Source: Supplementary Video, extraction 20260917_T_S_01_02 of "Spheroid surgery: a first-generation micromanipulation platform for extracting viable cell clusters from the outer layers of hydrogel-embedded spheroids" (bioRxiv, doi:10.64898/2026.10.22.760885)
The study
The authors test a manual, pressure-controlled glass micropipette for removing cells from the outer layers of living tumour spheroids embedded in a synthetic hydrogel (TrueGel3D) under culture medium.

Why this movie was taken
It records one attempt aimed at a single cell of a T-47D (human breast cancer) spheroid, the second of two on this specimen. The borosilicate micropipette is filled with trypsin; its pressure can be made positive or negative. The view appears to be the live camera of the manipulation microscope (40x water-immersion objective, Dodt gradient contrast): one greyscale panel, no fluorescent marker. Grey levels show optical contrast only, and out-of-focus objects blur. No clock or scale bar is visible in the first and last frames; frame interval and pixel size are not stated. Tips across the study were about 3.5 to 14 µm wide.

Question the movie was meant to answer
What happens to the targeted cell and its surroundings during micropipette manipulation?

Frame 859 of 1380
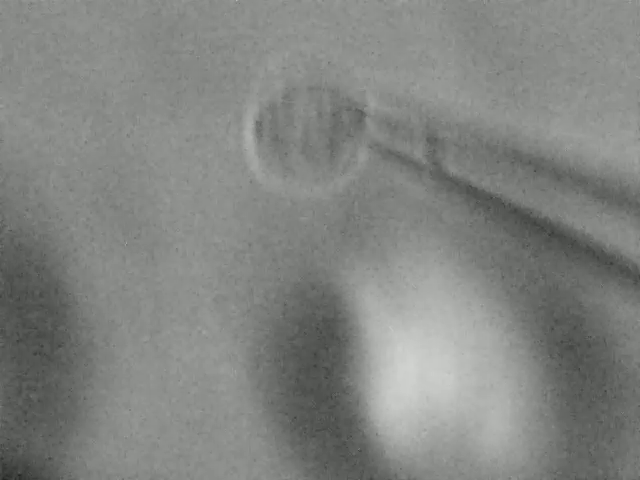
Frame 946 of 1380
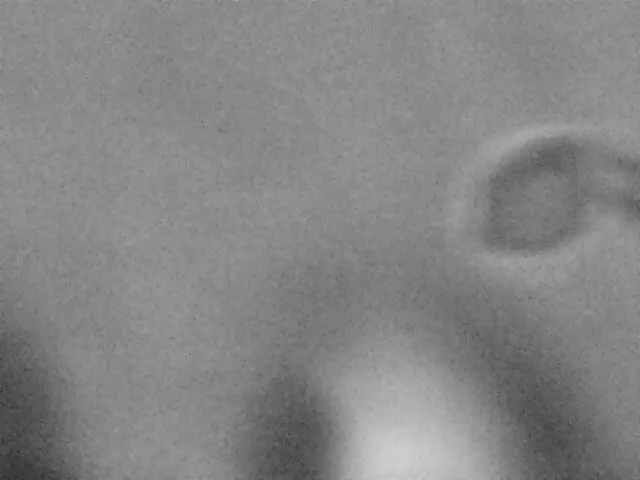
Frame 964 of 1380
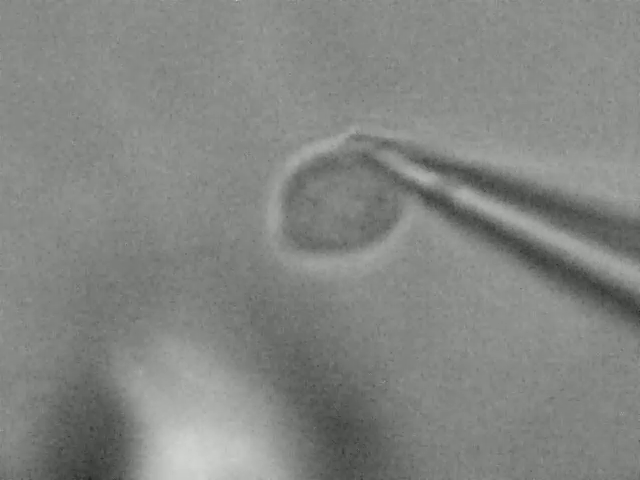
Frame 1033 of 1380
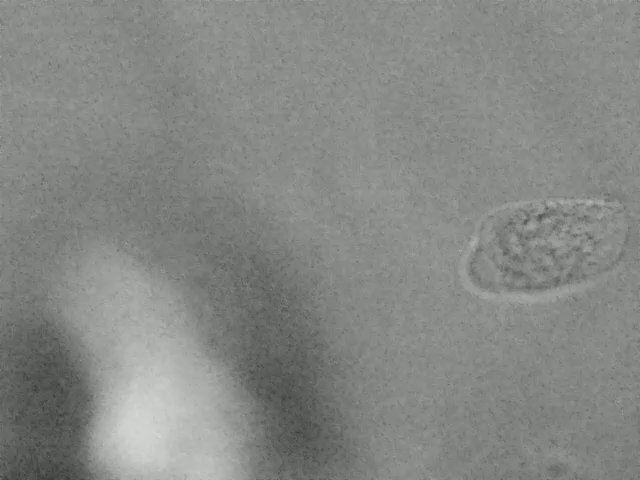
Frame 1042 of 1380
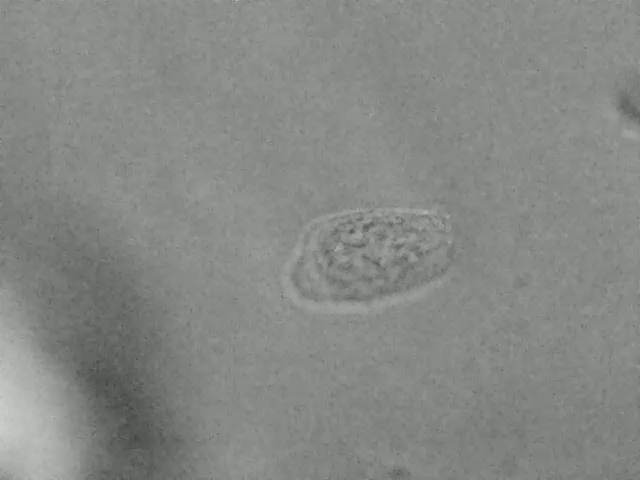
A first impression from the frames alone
The freed cell loses its roundness while still held, and keeps a fixed corner as it elongates. Seen: the cell is nearly circular at 709-787. By 905-964, still on the glass, it is oval. At 984, off the glass, it is oval with a blunt corner away from the tip. At 1042 and 1063 it is clearly elongated, and a blunt corner persists on about the same side. A feature that keeps its place works as a rough landmark and makes a large in-plane rotation less likely. Known: a suspended cell with an active actomyosin cortex normally rounds up when unloaded. Inference: the cell was under a persisting load, was confined by gel, or its cortex was weakened or remodelled so that it could not recoil. Earlier, while attached, the apex sprang back within a few frames (271-277), so the mechanical response may have changed after removal. Out-of-plane tilt is the main rival explanation.

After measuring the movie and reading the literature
Freed tumour cell is drawn out, stays elongated
One breast cancer cell (1 of 1 in this movie) pulled through gel on a glass pipette went from nearly round to clearly elongated and was still elongated when last traced with confidence; it kept moving after it left the glass, and the authors' dye test later found its membrane leaky, but the cause of the shape change was not tested.

The elongation is real in this one cell; the fixed corner, the 'unloaded' premise and any cause are not secure. No test in these movies separates pulling, tip contact, gel confinement, trypsin jet or lysis.

Seen. The cell comes off the spheroid round: aspect ratio 1.03-1.06 in 8 of 8 frames at 643-697, including defocused ones, and 1.05-1.06 at 772-811. It reaches 1.14 in the sharply focused frame 883, about 1.3 at 961-973 on the glass, and 1.37-1.40 just after leaving it. Automatic outlines then fail; unblinded hand outlines give about 1.8 at 1015-1018 and about 2 at 1042-1063. The fall from 2.09 to 1.86 is within reach of outline error but could be slight recovery, and an oval at 1354-1378, perhaps the same cell, is 1.37-1.38.

The corner is at lower left in some frames, but the largest left-side bulge is elsewhere in six others, and in focus the place holds a rounded lobe with a notch. It cannot rule out rolling.

The cell was not unloaded when first off the glass. It moved about 30 um more after visible separation, stopping near 997. A tether, flow or dragged gel could do this.

Against simple drag: about 60 um of earlier pulling left the cell round; its ratio hardly changed over 37 um at 901-928, then jumped over about 4 um at 928-961; the axis is roughly 10-30 degrees off the travel direction. I therefore claim only passive deformation by pipette and gel, cause unresolved (0.65).

Among five other movies, four end with a non-round cell or unit and one HeLa cell stays round; the T-47D ones were judged by eye. The spindle T-47D doublet had circularity 0.967 at its first later image and ended dye-negative, so being drawn out does not mark a dead cell.

The source paper reports this cell DRAQ7-positive from the first time point, circularity 0.751 to 0.797; the other single cell is similar (2 of 2), against initial medians of 0.927-0.967 in five other extractions. But three of those five held one dye-positive cell at the end and still had medians of 0.952-0.970, so leakiness alone does not explain a non-round shape. Edge contrast fell, which fits a breach or flattening. I put a membrane contribution at 0.4. Active cortical remodelling is untested.

Figures 1-3 and Supplementary Note 1 were examined; Fig 4 concerns a HeLa cluster and was not opened. No independent paper was opened. This is an ordinary manipulation effect with one caution: shape just after release does not report an unloaded cell.

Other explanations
(1) Out-of-plane tilt or rolling of an unchanged cell (0.12): against, nearly circular in all earlier views, gradual change, steady axis. Not excluded: no z-stack, and the corner fails as a landmark. (2) Defocus artefact (0.05): against, 8 of 8 frames at 643-697 stay 1.03-1.06 and focused frames 811, 883, 1018 rise 1.06, 1.14, 1.79; the last is a hand outline. (3) Active remodelling or specific weakening of the actomyosin cortex (0.1): no marker, untested. (4) Trypsin jet or swelling at release (0.2 as contributor): the protocol releases with positive pressure, but pressure is not shown in the movie. (5) Changed mechanical response inferred from spring-back at 271-277: weak; an attached cell under a small tip contact is a different load. These may overlap, so the numbers need not sum to one.

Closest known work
The only paper opened is the source preprint: same cell, its later low circularity and dye uptake. What is left as new is the course of the shape change before that first dye image, in one cell. No independent paper was opened; from search results only, as leads: PMC9268782 (suspended cells become ellipsoids under shear; no gel), PMC12055957 and PMC10366299 (cancer cells deform transiently in microchannels), PMC12868620 (permeabilised urothelial cancer cells swell and soften; electrical pulses), PMC5324053 (red-cell recovery depends on loading time). The literature comparison is therefore weak.

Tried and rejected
Automatic outlines from 1018 on: rejected, they locked on to granules. Carrying the record to the end of the file: rejected, as the view is lost around 1273; the oval at 1354-1378 has ratio 1.37-1.38, which would be partial rounding if it is the same cell. Corner as rotation landmark: rejected. Elongation growing with distance pulled: not supported. Granule tracking for rolling: not attempted, since focus changes between 883 and 1015 break the texture. Recoil at 271-277 as control: not comparable. My circularity values were not compared with Table 1, because methods and microscopes differ.

